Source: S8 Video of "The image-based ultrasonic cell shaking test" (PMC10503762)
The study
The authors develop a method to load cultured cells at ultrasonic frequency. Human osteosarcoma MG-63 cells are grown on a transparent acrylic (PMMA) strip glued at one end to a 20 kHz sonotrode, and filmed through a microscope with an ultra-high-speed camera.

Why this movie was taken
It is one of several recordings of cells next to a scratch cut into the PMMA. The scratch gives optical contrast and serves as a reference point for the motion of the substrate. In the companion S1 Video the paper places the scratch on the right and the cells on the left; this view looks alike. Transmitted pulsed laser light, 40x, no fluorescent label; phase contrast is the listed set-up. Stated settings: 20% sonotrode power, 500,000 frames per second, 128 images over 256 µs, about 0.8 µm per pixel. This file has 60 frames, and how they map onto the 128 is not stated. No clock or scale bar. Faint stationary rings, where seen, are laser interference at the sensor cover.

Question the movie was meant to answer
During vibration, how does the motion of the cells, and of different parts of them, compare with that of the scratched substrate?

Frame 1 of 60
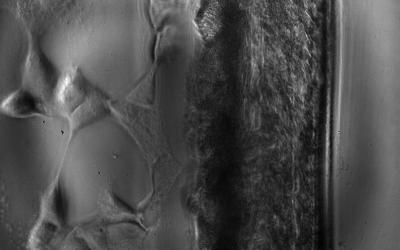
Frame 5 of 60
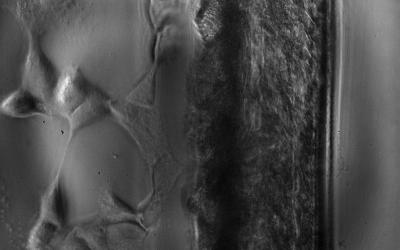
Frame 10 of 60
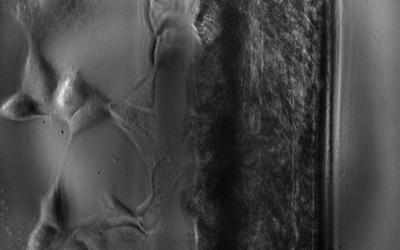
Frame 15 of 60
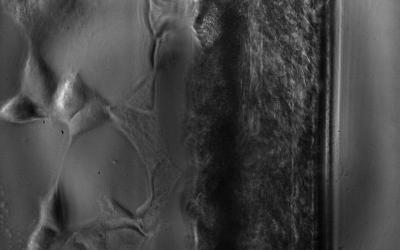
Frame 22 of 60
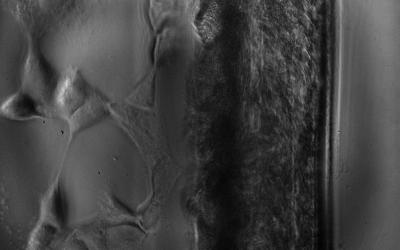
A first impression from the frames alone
One intercellular bridge lags the vibrating plastic and repeats the same loop each cycle. Seen: the bridge edge is nearly straight around frames 10-14 and 35-38 (outward strokes) and curved around frames 22-27 and 46-51 (returns), while neighbouring cell borders follow the scratch. At nearly equal substrate positions in frames 49 and 57 its shape differs, so shape depends on direction of travel as well as position. Inference: the strand is probably partly off the plastic and held back by viscous drag and its own compliance. The background asks how different cell parts move, and this is the clearest departure from rigid carriage. It implies that connections between cells, not only cell bodies, may take the local strain at 20 kHz.

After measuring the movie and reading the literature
A thin cell-to-cell link trails the vibrating plastic
When the plastic under a group of bone-cancer cells is shaken 20,000 times a second, the tapering edge of one cell, where it reaches towards its neighbour, follows late and with a smaller swing, while most nearby cell borders move almost exactly with the plastic.

The tests that would settle the cause could not be run: strand height, adhesions, fixed cells and medium viscosity are not in the data. What can be tested is the motion.

In S8 one thin edge trails the plastic, in 2 of 2 full cycles. The movie repeats every 25 frames, or 2 µs per frame at 20 kHz, and attached structures swing 2.97 px. Along the lower border of the dark-centred cell, towards the junction, lag climbs from 1° to 19° at x=38 and 31° at x=44, and amplitude falls to 0.86 of the substrate's. At the tip it reaches about 60-73°, with poor tracking. At similar outward and return positions the edge sits 1.8 px apart at x=38, and its loop is larger than at 5 of 5 other edges. A synthetic movie carried rigidly under the same shading gives lags within 0.3°, and 822 other points have a median lag of 1.1°. The 'adherent particle' in the first reading is camera dust.

Several measurements cut the other way. The right flank of the central body lags 11-28° at some points. A second thin strand in S8 shows no clear lag, though it lies mostly along the motion. Rounded or isolated bodies in S1, S5 and S7 lag as much or more, so this bridge is not the largest departure from rigid carriage in the series.

S5 holds a clearer strand. Its swing falls to a third of the substrate's along the span and recovers at both roots, with lags of 18-51°, while its end cells lag about 13-19°. Thus 2 of 3 thin links measured lag.

The best reading, inferred, is a weakly attached, compliant process held back by nearly still medium. Amplitude equals the cosine of the lag at x=38-44, as an overdamped tie would give, but this fails at the S8 tip and in S5. The paper's inertia may contribute; an optical shift of a raised edge is not excluded. Whether the S8 edge is a continuous bridge or a free tip is open, since x=53-59 could not be tracked. No strain was measurable, so 'connections take the strain' is not shown.

The paper plots lag for one cell body in S1 and calls S7 and S8 consistent; Figs 17-19 and the reviewer response measure no link. Viscous lag of adherent cells near 32 kHz is known. This is a real but modest new case of known behaviour.

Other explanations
1. Moving shading or camera dust mimics lag. For: brightness near the bridge cycles by 8-12 grey levels. Against: rigid synthetic control within 0.3°. 0.04.

2. Apparent shift of a raised, out-of-focus edge as lighting angle or focus changes; the paper admits bending. For: shading phase varies from -13° to -122° around the bridge; the profile fit falls at x>=47. Against: the bridge gradient is smooth, the central body as a block does not lag, and S5 repeats. Missing test: height. 0.16.

3. Inertia of a massive cell body, the paper's explanation. For: the dark-centred cell lags 9° as a block, points on it up to 15°; the flank of the central body lags 11-28°; S1 body 51°, S7 two cells 33° and 51°, S5 rounded cells 76-84°. Against as the sole cause: the S8 lag is largest at the thin tip, and the S5 strand trails more than its two end cells (about 13-19°). 0.2 as main cause; it may act together with drag.

4. A free tip, not a bridge: x=53-59 not trackable. About 0.4; it can hold with any of the mechanisms above, leaves the lag intact, and removes 'connections take the strain'.

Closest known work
Nearest opened: PMC10503762 (source): same set-up and lag, in a cell body in S1. Left as new: the lag measured along one thin edge in S8 and one strand in S5, graded from the roots, with a repeating loop in S8.
PMC6481704 (opened in passages): single adherent HT-29 cells on resonators near 32 kHz; loss tangent 1.88 for live cells. Same: viscous lag of adherent cells at tens of kHz. Differs: whole cells, vertical motion, no links.
PMC10565720 (opened in passages): ultra-high-speed strain in MG-63 cells beside microbubbles; no vibrating substrate, no bridges.
PMC7393350 and PMC3948700 (abstracts only): resonator viscoelasticity of adherent cells; vibrated osteocyte-like cells at 30-100 Hz.
Six searches returned no link lagging a substrate at 20 kHz; the index holds open papers only.

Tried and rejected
Two-dimensional block tracking of the bridge failed (correlation 0.16), so y-only edge tracking was used. My first tracker had a sign error; its numbers were discarded for a check. The first S5 trace wandered off the strand and was replaced by a fixed-path trace. The 'adherent particle' was rejected as a reference (sensor dust). My earlier claim that the central body is carried rigidly was narrowed: its right flank lags locally. Not done: strand length or strain, x=53-59, a resonance fit, transverse tracking of the steep S8 fibre, movies S2, S4 and S6.

